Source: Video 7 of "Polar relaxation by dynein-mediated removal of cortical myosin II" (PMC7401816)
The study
The authors film one-cell-stage C. elegans embryos, immobilized on a coverglass without being flattened, to study how astral microtubules and the motor dynein influence the cortical actomyosin network during cytokinesis.

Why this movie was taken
To compare myosin II with the plasma membrane during anaphase. The embryo expresses NMY-2::tagRFP-T (nonmuscle myosin II) and PH(PLCδ1)::GFP (a plasma membrane marker); no RNAi or drug treatment is mentioned. Both were imaged simultaneously in the midplane with a dual-camera spinning disk confocal microscope. Only part of the embryo is in view. Left panel: PH alone, inverted grayscale (darker means more signal). Middle: merge, PH green and myosin II magenta (overlap appears white). Right: myosin II alone, inverted grayscale. White, green and magenta arrowheads were added by the authors to point out cytoplasmic particles. One image every 0.77 s; the printed clock runs from 0.0 to 10.8 s. Some frames are repeats. Scale bar 5 µm.

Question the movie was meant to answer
How do the myosin II and membrane marker signals relate to each other on particles in the cytoplasm, and how do these particles behave over time?

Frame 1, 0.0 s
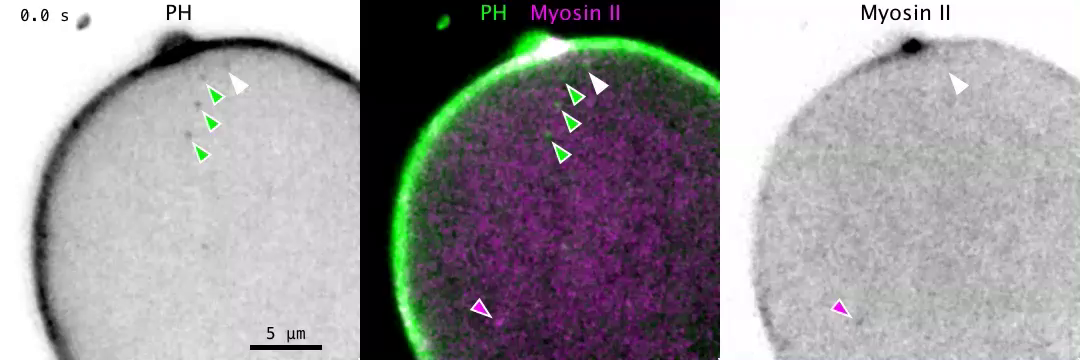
The system is one end of a one-cell C. elegans embryo in anaphase. A plasma membrane lies over a thin contractile cortex of actin and nonmuscle myosin II. PH(PLCδ1) binds PI(4,5)P2, so it reports membrane carrying that lipid, while NMY-2 reports the motor that tenses the cortex. From other work, astral microtubules reach the cortex during anaphase, and cortex-anchored dynein pulls on them to position the spindle. The same motor could carry cortical material or small pieces of membrane inward. Neither microtubules nor dynein is labelled here, so the movie asks whether myosin and membrane travel on the same particles, and where those particles go.

At this moment PH outlines a continuous, rounded membrane. Myosin II is mostly a diffuse cytoplasmic pool with only a faint, patchy cortical rim, so this region is not strongly enriched in contractile myosin. The exception is a dense myosin focus beside a membrane bulge, probably the polar body, which would make this the anterior end. Three faint PH particles line up inward, about 2–6 µm from the surface, perhaps along a shared track. A myosin-only particle already stands out about 7 µm in from the lateral cortex. The particle that the authors mark as double-positive, near the cortex, is so far only a weak PH spot without resolvable myosin. One frame cannot show origin or direction.

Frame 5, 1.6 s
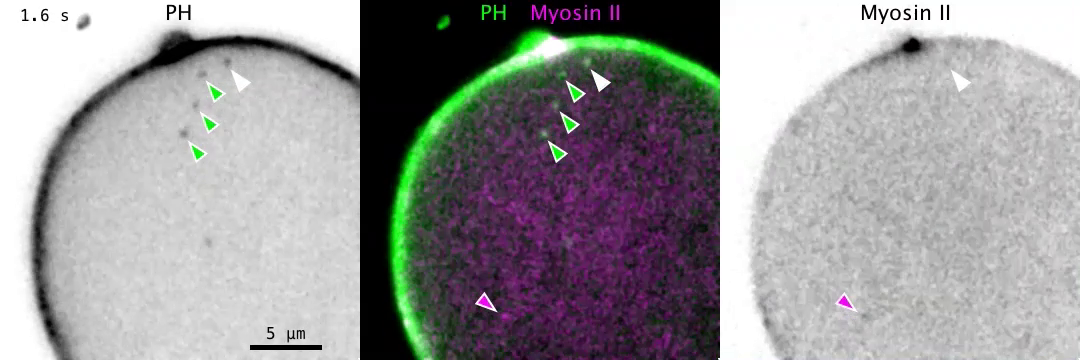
The particles near the cortex stay as separate, persistent structures and barely travel. The three PH particles keep their order and spacing, and the innermost shifts only about 0.3 µm in 1.6 s, mostly sideways rather than deeper. In other work on one-cell C. elegans embryos, early endosomes near the cortex wander at about 0.2 µm/s, and those that set off for the centrosome run at about 1.3 µm/s (PMC1876258). These particles behave like the slow class, so they are probably paused, loosely tethered or drifting with the cytoplasm. Their row still allows a shared microtubule track, but gives no evidence of transport along one yet.

The particle marked as double-positive is now clear in PH, about 1.5 µm beneath the membrane, and a weak myosin II signal is rising at the same place. It may be a membrane piece recently drawn from the surface with some cortical myosin on it, but no detachment is visible. The innermost PH particle also shows a weak myosin signal at 0.8 and 1.6 s, so the division into marked classes may not be strict.

The faint myosin-only particle moves about 0.5 µm, mainly after 0.8 s, with no matching PH spot, which would fit cortical material without membrane. The surface itself shows no clear change.

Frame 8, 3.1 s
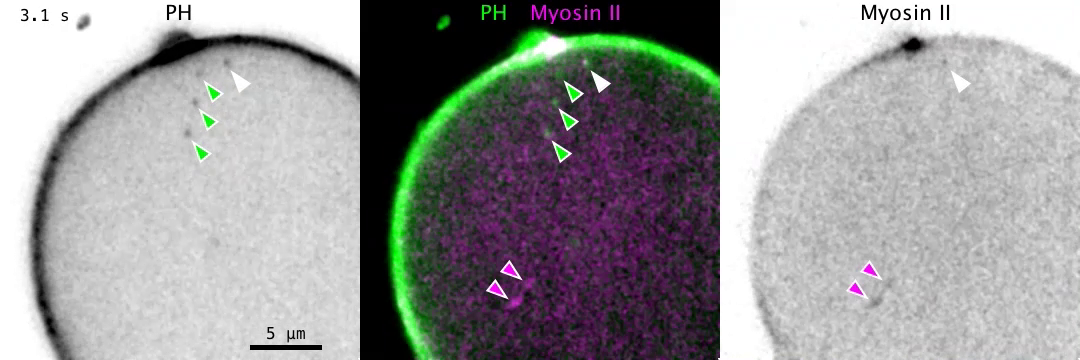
A myosin II particle is now moving inward through the cytoplasm at a speed that fits motor transport. If the brighter, trailing particle is the one tracked so far, it covers about 1.2 µm in 1.5 s, at roughly 0.6 and then 0.9 µm/s, away from the lateral cortex and obliquely toward the embryo interior. Dynein hauling cortical material along an astral microtubule toward a centrosome would explain this, though neither is labelled.

A second, fainter myosin focus appears about 1.6 µm ahead on a similar heading, with a weak myosin signal between the two. It may have entered the focal plane or split off, or both foci may belong to one stretched strand of cortical network. Neither has a matching PH spot, strengthening the case for myosin cargo without detectable PI(4,5)P2 membrane.

The double-positive particle near the cortex now carries both markers: at 2.3 and 3.1 s its PH spot holds a compact myosin II focus. Membrane and myosin can therefore share a particle, and this one stays put while the myosin-only cargo runs, so carrying myosin is not by itself enough to set a particle moving. The three marked PH particles also hardly move. A deeper, unmarked PH particle creeps about 0.5 µm in the same interval.

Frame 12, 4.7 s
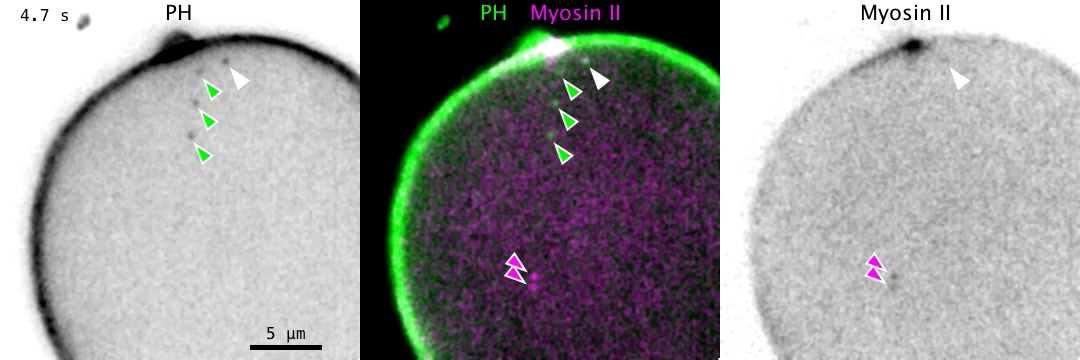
The two myosin II foci are converging. Their separation falls from about 1.6 µm to 1.0 and then 0.8 µm, mostly because the trailing focus advances about 1.8 µm inward, at roughly 1.5 and then 0.8 µm/s. The leading one creeps only about 0.6 µm. They remain distinguishable, so no fusion is visible.

This unequal motion argues against two cargoes carried at one steady speed. One reading is a stretched piece of cortical network whose trailing end is being drawn in, by myosin contraction or elastic recoil, while the front is held or slowly pulled. Two separate dynein cargoes, one catching up with a stalled or slower one, fit as well, and the authors mark two particles; the weak signal between the foci does not decide it. The leading focus is now the brighter, perhaps through compaction or a small focal shift.

Neither focus gains detectable PH signal. The three PH particles near the cortex shift by only a few tenths of a micrometre. The double-positive particle stays in place; its myosin drops out at 3.9 s and returns together with a bright PH spot at 4.7 s, probably because it moves slightly in and out of focus.

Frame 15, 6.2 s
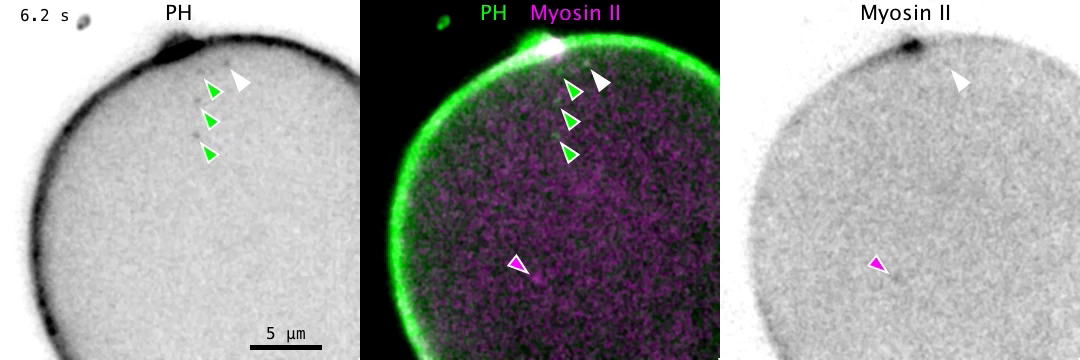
The two myosin II foci have come together into a single patch that has almost stopped moving. By 5.4 s only one broader focus remains, within about 0.3 µm of the leading focus's last position, and it stays there through 6.2 s. A stretched piece of cortical network shortening onto a relatively fixed front would end this way, and so would a second cargo catching up with a stalled one. The trailing focus could also simply have left the focal plane.

The remaining focus does not gain brightness as a lasting merger of two bright spots should; it spreads and then fades somewhat. The actomyosin may be losing NMY-2 to the diffuse pool, or the focus may be leaving the focal plane.

Beside the membrane, the double-positive particle changes shape. At 5.4 s its PH signal stretches back toward the plasma membrane, with its myosin II at the deeper end, and by 6.2 s it is a compact spot again, still with myosin. This would fit a short membrane tube with myosin at its tip that is pulled briefly and released, although the link to the surface is faint and lasts one image. The marked PH particles dim a little, and the innermost shifts about 0.4 µm sideways, with no inward run.

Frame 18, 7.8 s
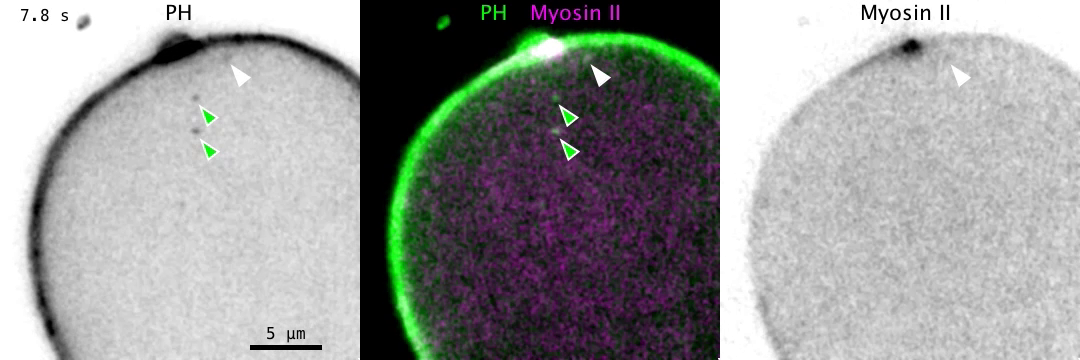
The myosin II particle drops out of view, and two of the membrane particles outlast it. Its focus stays nearly in place through 7.0 s, then cannot be told from the diffuse pool at 7.8 s, never having acquired a PH spot. The actomyosin piece may have disassembled and released its NMY-2, or it may have left the focal plane; one image without it does not separate these.

The two inner PH particles become clearer over the same interval, so their earlier dimming was probably a small focal change, and bleaching or general defocus is a poor explanation for the missing myosin.

The outermost PH particle of the row can no longer be followed reliably. The other two edge about 0.1–0.3 µm toward the cortex, which fits slow cytoplasmic drift or loose tethering rather than dynein-driven inward transport.

The double-positive particle still carries clear myosin II with its PH spot at 7.0 s. By 7.8 s both signals weaken together and the PH signal looks smeared toward the surface, so membrane and myosin may be leaving the plane as one object or being drawn back to the cortex.

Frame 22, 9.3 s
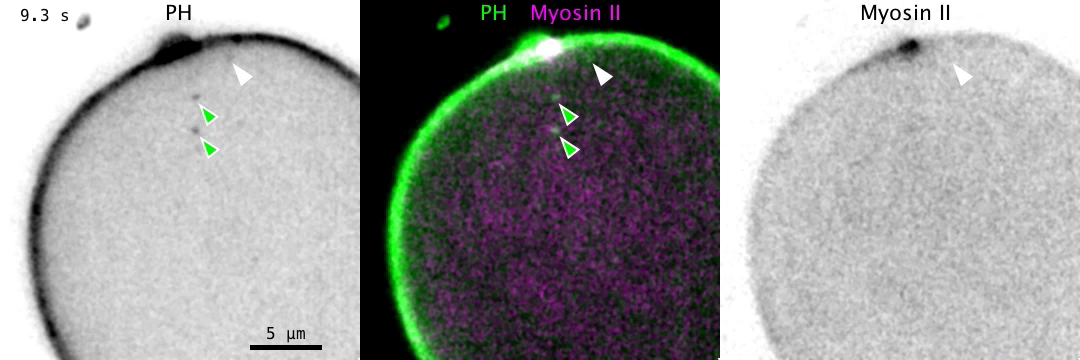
The two remaining membrane particles stay almost fixed in the cytoplasm, so they still behave as paused or tethered vesicles rather than moving dynein cargo. Each shifts by no more than about 0.2 µm, with no net inward movement, and they stay about 2.3 µm apart. The slow drift toward the cortex seen earlier does not continue. The inner particle's PH signal sharpens at 8.5 s and softens again by 9.3 s, probably a small focal change. Neither has a resolvable myosin II spot.

A faint myosin focus shows at 8.5 s about 0.5 µm from where the myosin-only particle was last seen, and is gone again by 9.3 s. If it is the same particle, then its disappearance at 7.8 s was at least partly a small focal excursion, and a stationary remnant was still losing signal; a different particle crossing the plane would look the same.

The double-positive particle stays beside the membrane as a faint PH signal elongated toward the surface at 8.5 s, which could be a thin membrane tube still attached there. Its myosin II is no longer resolved, so the membrane now outlasts the myosin on this particle. The elongated signal is only just above background by 9.3 s.

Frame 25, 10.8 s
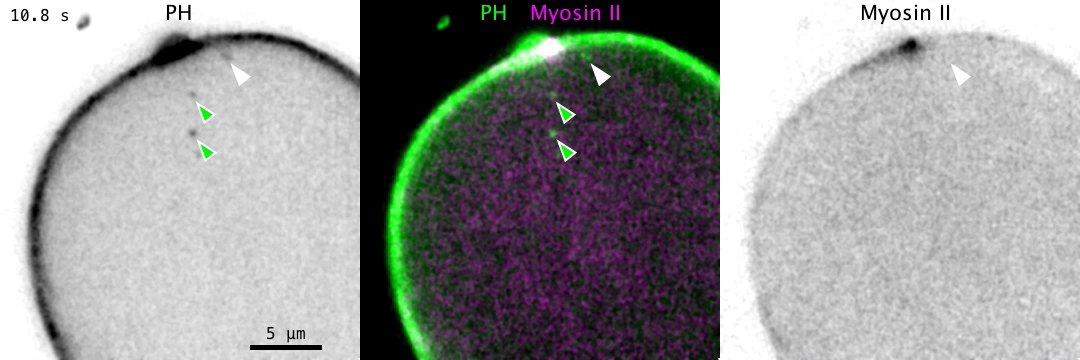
The membrane beside the polar body probably holds a short, thin tube here, drawn inward from the surface. The PH signal of the double-positive particle is elongated at both 10.1 and 10.8 s, first toward the nearest plasma membrane and then obliquely toward the polar-body side, while the compact PH particle deeper in stays round. Continuity with the surface is still unresolved, and a nearby elongated vesicle would also fit. In other work on one-cell C. elegans embryos, cortical dynein-dependent force generators draw such invaginations toward the centrosome; they are common when the cortex is weakened but few, and mostly posterior, in untreated embryos (PMC2924899). Myosin II is not resolved on it at this stage, although it was earlier, so what remains is mainly membrane.

The two deeper membrane particles spread from about 2.3 to 2.7 µm apart, each shifting about 0.3 µm, one toward the surface and one slightly deeper. That fits independent jitter of loosely held vesicles better than transport. Both remain visible, the inner one as the brighter, compact spot.

The myosin-only focus is not detected in these last images, so the most mobile cargo here travelled inward without detectable PH membrane and did not last.

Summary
In this one-cell embryo, a PI(4,5)P2-containing plasma membrane covers an actomyosin cortex that is only faintly enriched in NMY-2, apart from a focus at the probable polar body. In anaphase, dynein on astral microtubules is known to pull on this surface; neither is labelled here.

Three kinds of particle are visible. A myosin-only focus moved inward by about 3.4 µm between 0.0 and 4.7 s, slowly at first and at up to about 1.5 µm/s. A second focus appeared ahead of it at 3.1 s, the pair became one patch by 5.4 s, and that patch stalled and faded, missing at 7.8 s with a faint possible return at 8.5 s. Three marked PH particles near the polar body shifted only by fractions of a micrometre; one was lost by 7.8 s. A double-positive particle stayed about 1.5 µm beneath the membrane, carried myosin II with PH from about 1.6 to 7.8 s, and was drawn out toward the surface at 5.4 s and again from 7.8 s.

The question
The movie answers it: myosin II and membrane can share a particle, but need not. Shared cargo is clearest at 2.3–3.1 and 7.0 s, when the double-positive particle has a compact focus in both channels; by 8.5 s its myosin is no longer resolved while faint PH persists. Myosin without detectable PH is clearest from 0.0 to 7.0 s on the moving foci. PH with little or no myosin is clearest for the pair at 7.8–10.8 s, although the inner of these showed a weak myosin signal at 0.8–1.6 s.

Behaviour differed too. Only the myosin-only cargo made a fast inward run; PH-bearing particles, with or without myosin, stayed nearly in place or crept. Its speed is close to that of early endosomes moving to the centrosome in one-cell C. elegans embryos (1.3 µm/s, PMC1876258). No particle was seen detaching completely from the surface, and dynein's role is not tested here. In companion recordings by the same authors, inward myosin tracks in an anaphase embryo are missing after dhc-1(RNAi), which supports dynein.

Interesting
1. The two myosin foci may be ends of one contracting strand, since the trailing end closed on a slower front, or two cargoes that met. Low confidence in either. Faster volumetric imaging with an F-actin marker would show whether a filament joins them, and reducing myosin motor activity should slow shortening if contraction drives it.

2. The double-positive particle may be the tip of a membrane tube, stretched, compact and stretched again, that loses myosin before membrane. A companion movie shows invaginations with and without myosin at the tip, and dynein-dependent invaginations are known from weakened cortex (PMC2924899). Low to moderate confidence: the link to the surface is faint. Faster imaging with a microtubule marker, and dynein depletion, would test it.

3. The surface over the pole moves outward by about 0.3–0.5 µm between 0.0 and 10.8 s, but by only about 0.1 µm farther along the side, while the lateral myosin rim loses about 40% of its excess signal. The diffuse pool drops only about 13% and the polar-body focus does not fade, so bleaching alone is a poor explanation. The cortex may be relaxing at the pole, through removal of myosin by astral microtubules and dynein or through Aurora A inhibiting ECT-2 there (PMC9799973). Low confidence: embryo movement and focus could contribute. Whole-embryo outlines with dynein or Aurora A depletion would distinguish these.

